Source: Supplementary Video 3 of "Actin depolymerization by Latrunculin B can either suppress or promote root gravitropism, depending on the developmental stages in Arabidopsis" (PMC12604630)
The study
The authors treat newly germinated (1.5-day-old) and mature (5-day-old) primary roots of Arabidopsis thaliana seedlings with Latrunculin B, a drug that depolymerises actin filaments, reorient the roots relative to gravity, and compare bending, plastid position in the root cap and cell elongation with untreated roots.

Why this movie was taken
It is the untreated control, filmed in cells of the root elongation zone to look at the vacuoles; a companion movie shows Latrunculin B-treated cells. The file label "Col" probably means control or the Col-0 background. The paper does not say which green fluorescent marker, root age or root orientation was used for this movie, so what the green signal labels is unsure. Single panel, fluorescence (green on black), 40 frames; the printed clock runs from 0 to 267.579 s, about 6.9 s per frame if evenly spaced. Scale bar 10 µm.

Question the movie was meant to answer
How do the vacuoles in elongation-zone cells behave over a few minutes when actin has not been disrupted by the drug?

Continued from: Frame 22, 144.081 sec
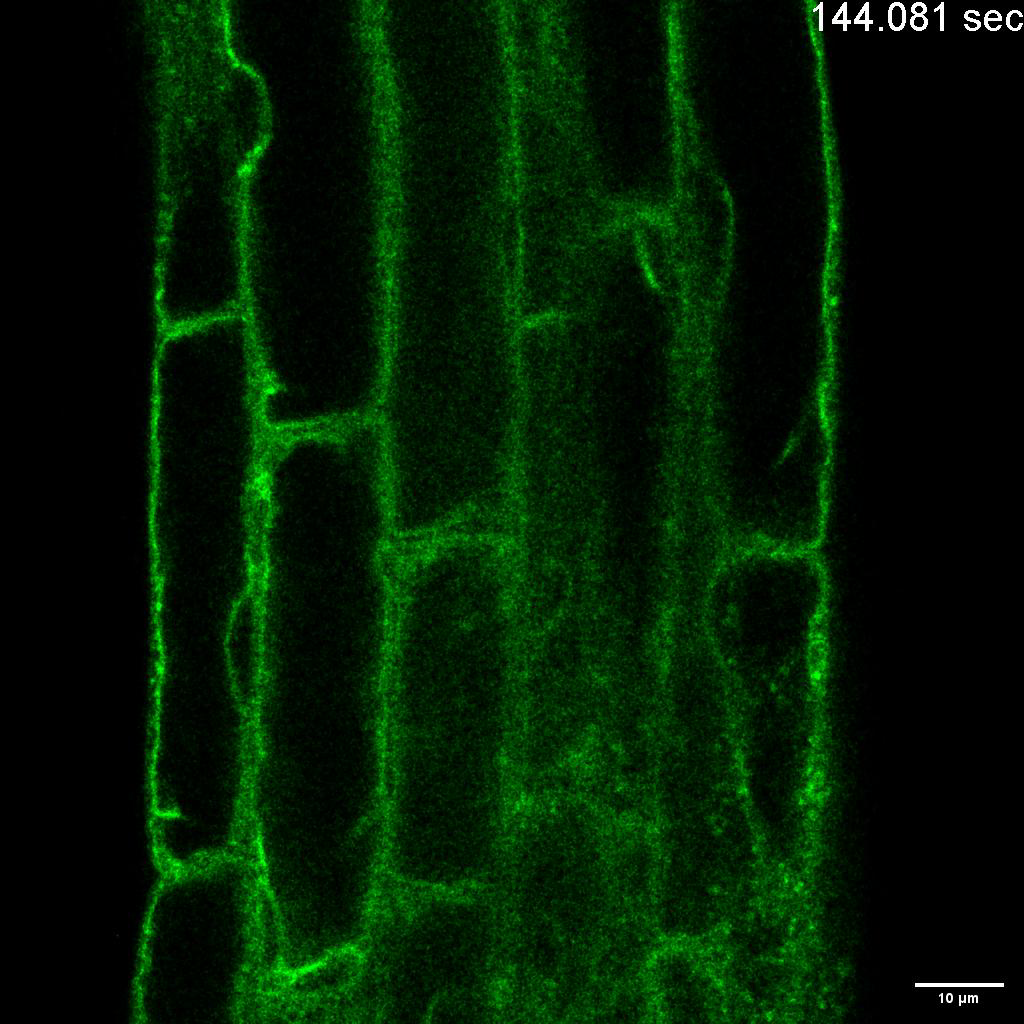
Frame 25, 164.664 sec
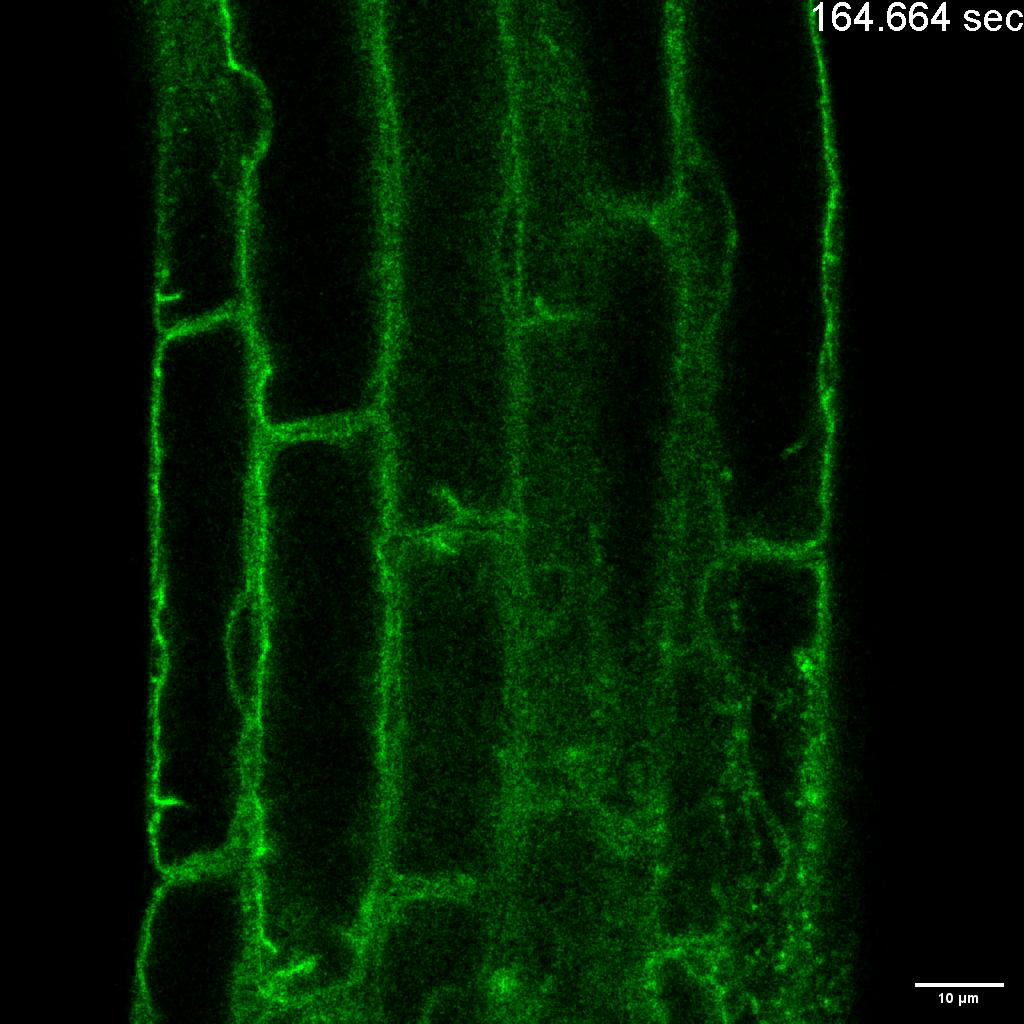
The cells are now opening folds at their ends, turning smooth partitions into short spurs. At the third file's middle end wall, the layer arching over a small lumen loses its smooth outline by 158 s, and a forked spur about 4 µm long stands in the upper vacuole. The fork probably marks where membrane sheets or strands meet. In the second file, the pocket at the base collapses by 151 s and its layer then separates into stubs, while the thick fold higher in that file smooths against the end wall.

The outermost cell's released strand stops retreating: its free end moves only about a micrometre or less between frames. It is the part nearer the outer wall that fades from view by 158 s, leaving a short bright segment in the lumen. The strand has probably tilted partly out of the section, which also weakens recoil as the only reading of its earlier jump. Below it, granular material still crosses the lumen as neighbouring strands shift, favouring a cytoplasmic bridge over a passing grazing cut.

A spur appears above the first file's upper end wall by 151 s, while the spur that emerged lower on its outer wall by 130 s still holds, as does the long side-wall bow. This contrast still fits local traction, possibly actomyosin, though out-of-plane tilting could contribute.

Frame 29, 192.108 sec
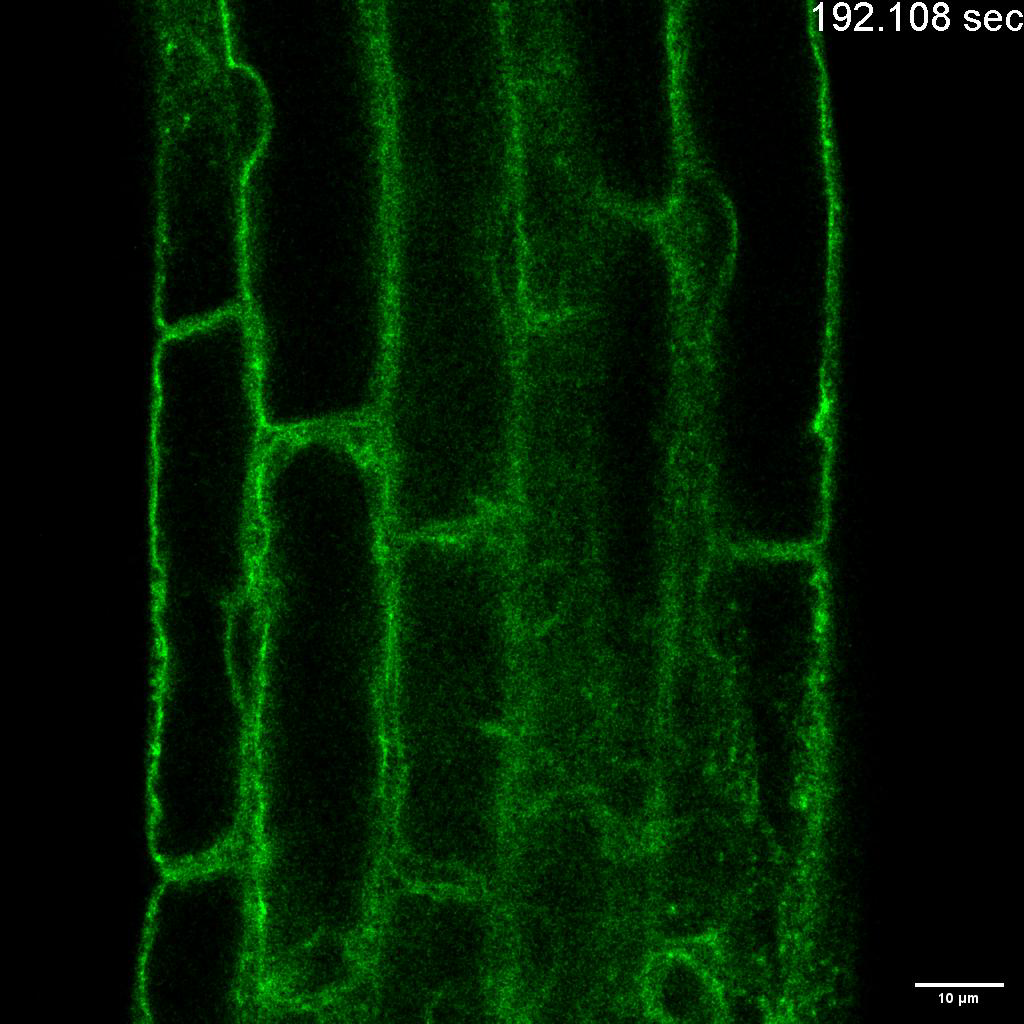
The vacuoles are now drawing spurs back into the cortical layer while one rounds off at its end. In the second file, cytoplasm thickens beneath the upper end wall by 185 s, and by 192 s the vacuole ends in a smooth arch with filled corners reaching some 5–6 µm down the side walls. Cytoplasm has probably moved into the corners, or the section has met a folded tonoplast there; the end wall itself stays put.

In the third file, the forked spur shortens and moves to the corner, merging by 192 s, while another spur appears lower on that side wall by 185 s. The outermost cell's released strand regains its visible link to the side wall by 171 s; its free end then draws in about 3 µm to leave a nub by 178 s, supporting absorption. The lens on the third–fourth file boundary, closed by about 120 s, is back as a narrow slit some 2–3 µm wide, so that gap between layers recurs at one site.

Both first-file spurs vanish, the lower one more slowly, so its persistence was temporary. The granular bridge also clears by 178 s, leaving material along the inner side. Walls and bows hold, consistent with local traction, possibly actomyosin.

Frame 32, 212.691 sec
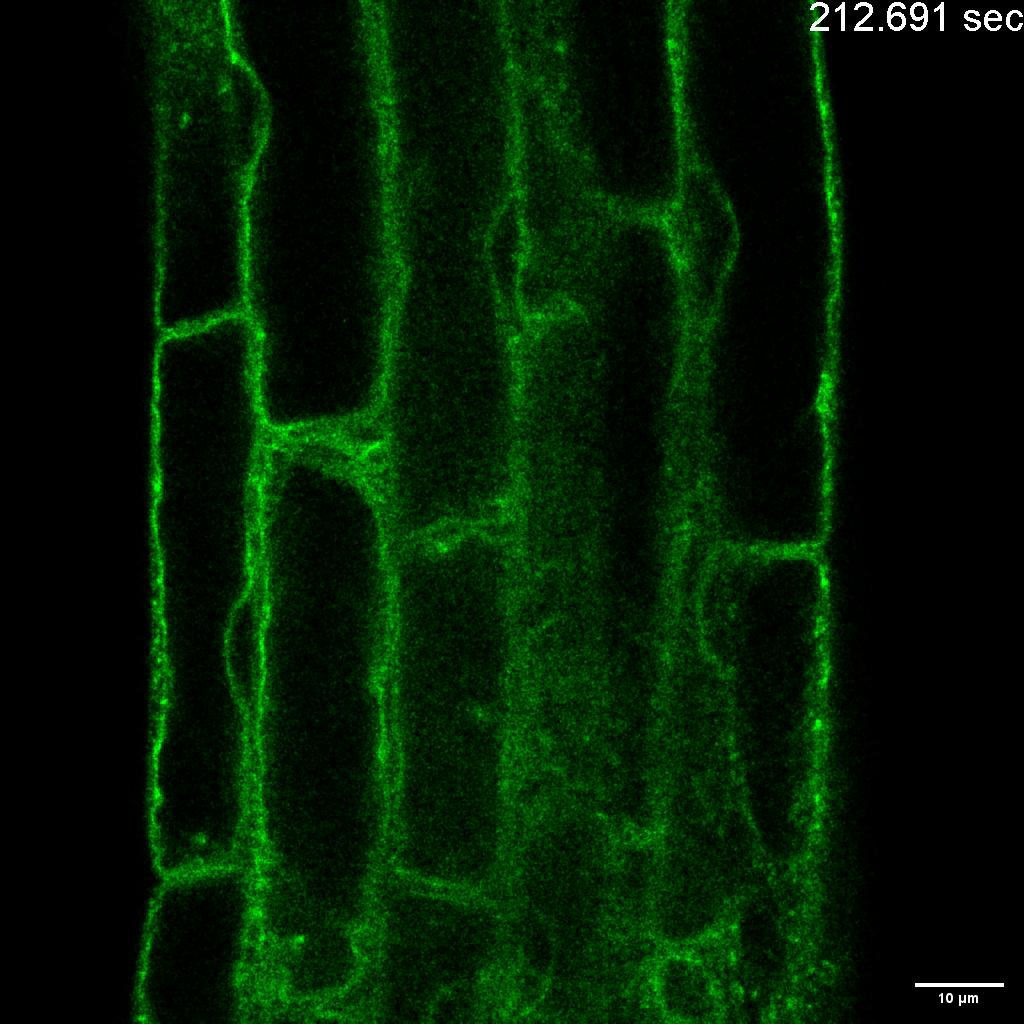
The cytoplasm is spreading across one cell end while the vacuole cuts a spur loose elsewhere. Beneath the second file's upper end wall, the symmetric arch becomes lopsided: labelled material thickens from 199 s and by 213 s covers the whole cell end, pushing the lumen's edge back from 1–2 to about 4–6 µm below the wall in the middle and on the first-file side. It is brightest on the third-file side, where a slanting mass with small gaps fills the corner. Cytoplasm has probably flowed into the cell end, though a tonoplast fold tilting through the section could add to this.

In the third file, the low side-wall spur loses its visible link to the wall by 206 s, leaving an isolated body, probably a strand cut across. In the outermost cell on the opposite flank, the nub slides about 3 µm along the wall and flattens, while below the end wall the lumen gains a smooth inner edge.

The lens on the third–fourth file boundary widens from about 2.5 to nearly 4 µm and takes the shape of the other bows; a nucleus or other organelle moving into the section there would explain it. The older bows keep their length and depth. Walls hold.

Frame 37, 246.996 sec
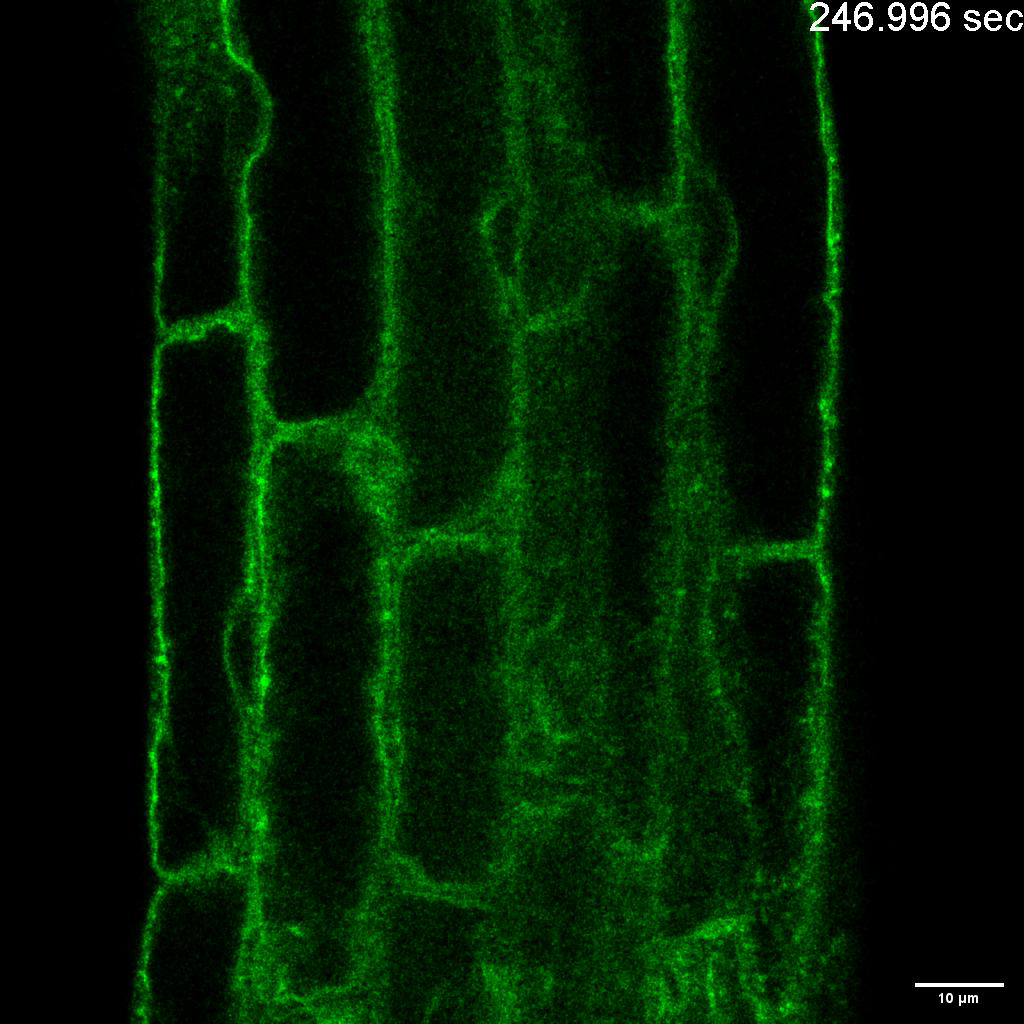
The cells are gathering loose cytoplasm and strands into corners while other strands extend again. Beneath the second file's upper end wall, the mass draws back from the first-file side and compacts by 247 s into a rounded, granular patch about 6 µm across against the third-file side, so organelle-containing cytoplasm has probably pooled there. In the third file, the isolated body reaches the fourth-file side wall by 220 s and is gone by 226 s, supporting a cross-cut strand merging with the cortical layer. The ragged folds at that file's middle end wall smooth into an arch by 247 s.

In the outermost cell on the opposite flank, a thin strand stretches inward from the nub, reaching about 8 µm by 233–240 s, then vanishes. The nub's flattening was therefore not final absorption; it may anchor a strand that swings through the section.

In the first file, a spur returns to the outer side wall by 226 s. As it shrinks, a faint layer arches over the cell's lower outer corner, enclosing a dark pocket about 5–6 µm across by 247 s, probably a tonoplast sheet beginning to partition the vacuole in this plane.

The third–fourth file lens shortens and rounds, while the walls hold. Local traction, possibly actomyosin, still fits.

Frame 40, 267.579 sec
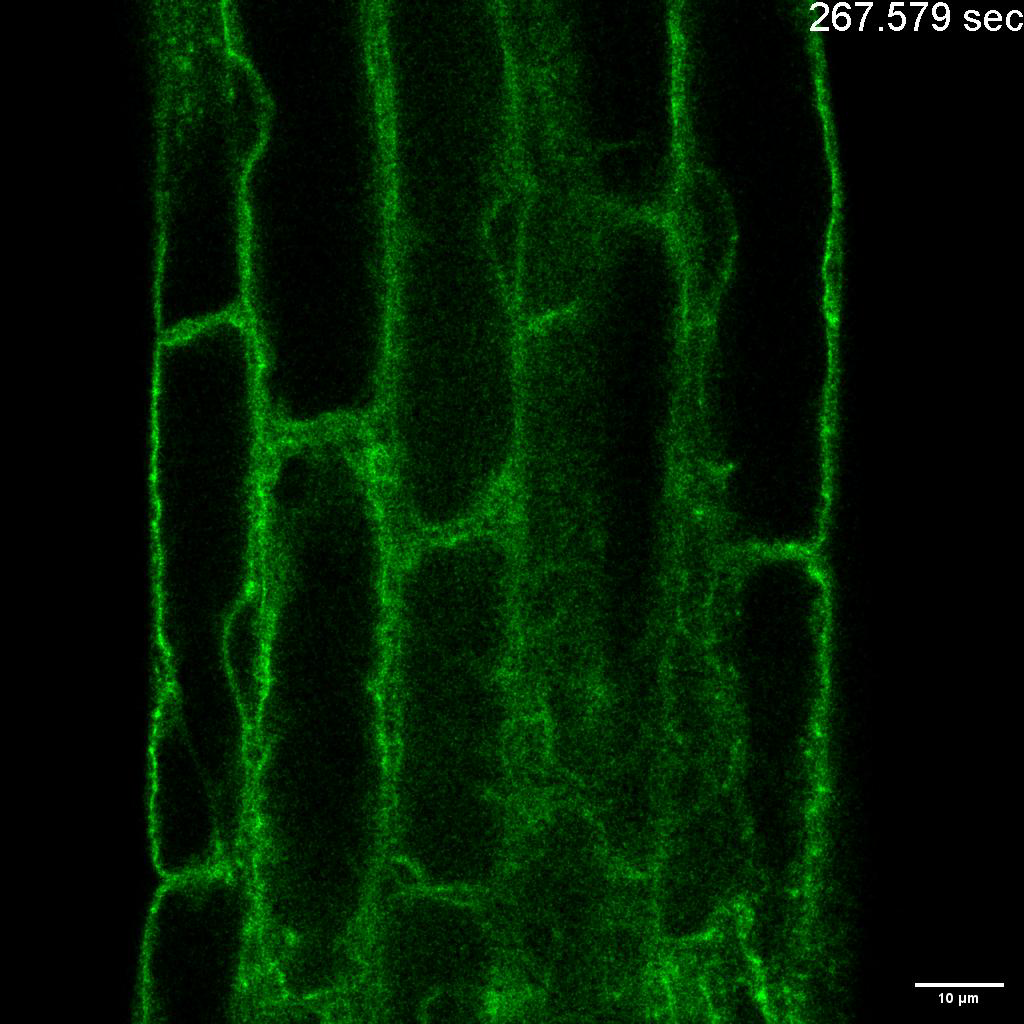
The vacuoles are still refolding as the recording ends, and the first file shows best what one of these strands is. The pocket in that cell's lower outer corner grows from about 5–6 µm to roughly 6 by 15 µm by 267 s. Its border, a broad haze at 247–254 s, sharpens into a line almost 20 µm long from the outer side wall to the lower end wall. A haze that narrows to an edge is what a tonoplast sheet would give as it turns upright through the optical section, so this is probably a sheet partitioning the vacuole rather than a lone strand; gaps out of plane could still connect the two sides.

Beneath the second file's upper end wall, the bright patch of pooled cytoplasm persists on the third-file side. A dimmer veil deepens over the rest of the cell end, and by 267 s a clear lumen about 3 µm wide stands out in the opposite corner, probably a vacuole fold among thin cytoplasm. Above the third file's lower end wall, a fold curls into a small hook.

Over the full 4.5 min, end walls shift by about 1.5 µm at most and the first file's complete cell gains perhaps 0.3–0.6 µm, while folds and pockets many times larger form and reverse within tens of seconds. Control vacuoles thus remodel continually and locally; whether actomyosin drives this needs the Latrunculin B comparison.

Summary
The central vacuole fills most of each elongation-zone cell, and its turgor presses the cytoplasm into a thin rim along the wall. The labelled layer, most likely tonoplast, is continually folded, split and smoothed while the walls shift by about 1.5 µm at most. By 21 s, isolated bodies join the rim and end folds open. By 62 s, a fold in the third file has become a hook, which closes into a loop by 82 s and flattens by 96 s. At the second file's lower end a partition forms by 103 s and opens again by 110–123 s, while a strand partitions a corner of the outermost cell on the opposite flank. That strand lets go by 137 s, retreats once, and collapses to a nub by 178 s. At the second file's upper end wall, the layer forms an arch by 192 s, covers the cell end by 213 s and pools on one side by 247 s, where it stays. By 267 s a sheet partitions the lower corner of the first file. Tilting sheets could mimic some events. In other plant cells, actin and myosin move such strands; here that remains a guess.

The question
With actin undisrupted by the drug, the central vacuoles stay large, but their folds, strands and edge pockets reshape over seconds to tens of seconds, often reversibly. The sequence at 62–96 s shows a hook closing and flattening; 82–123 s shows a partition forming and opening; 123–178 s shows another releasing and condensing. Some side-wall bows persist throughout. The movie answers the descriptive question clearly for these cells, in one optical plane. It answers only partly what the vacuoles do as whole compartments, because the marker is unstated and fusion cannot be separated from folding; in tobacco cells such sheets have gaps and the vacuole stays one compartment (PMC1190192). It cannot by itself show that actin is responsible. In the companion Latrunculin B movie, with the same frame timing, the label rings smooth, often rounded vacuoles that barely change: the pattern across vacuolated cells still correlates at about 0.92–0.93 after 206 s, against 0.68–0.79 here. That agrees with the drug stopping the remodelling, and with rounder vacuoles reported after actin depolymerisation (PMC6801981). But it is one root, with smaller cells and less merged vacuoles, so cell age could contribute.

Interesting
Remodelling proceeds with very little elongation. The first file's complete cell stays about 61 µm long and gains perhaps 0.3–0.6 µm, whereas average and example peak rates of 24–45% per hour (PMC10671601) would add about 1–2 µm in 4.5 min. These cells may be past or short of peak growth, or imaging may have slowed them. I am moderately sure, because the layer at the end walls changes thickness; tracking end walls for 30 min alongside vacuole motion would test it.

The lens on the third–fourth file boundary closes by about 120 s, reopens as a slit by 178 s and widens to nearly 4 µm, and the first file's bows persist. Bow contents are brighter than the vacuole lumens, so a nucleus or other organelle probably holds the tonoplast off the wall. I am sure of the recurrence and less sure of the cause; a nuclear marker with z-stacks would test it.

The outermost cell's partition loses contact with the end wall within about 7 s, and its tip jumps some 5 µm in the next 7 s before stalling. This might reflect stored membrane tension or motor pulling. Confidence is low, because the strand then fades in part, as if tilting. Fast volumetric imaging with tonoplast and actin markers, followed by laser cutting of strands, would distinguish these.

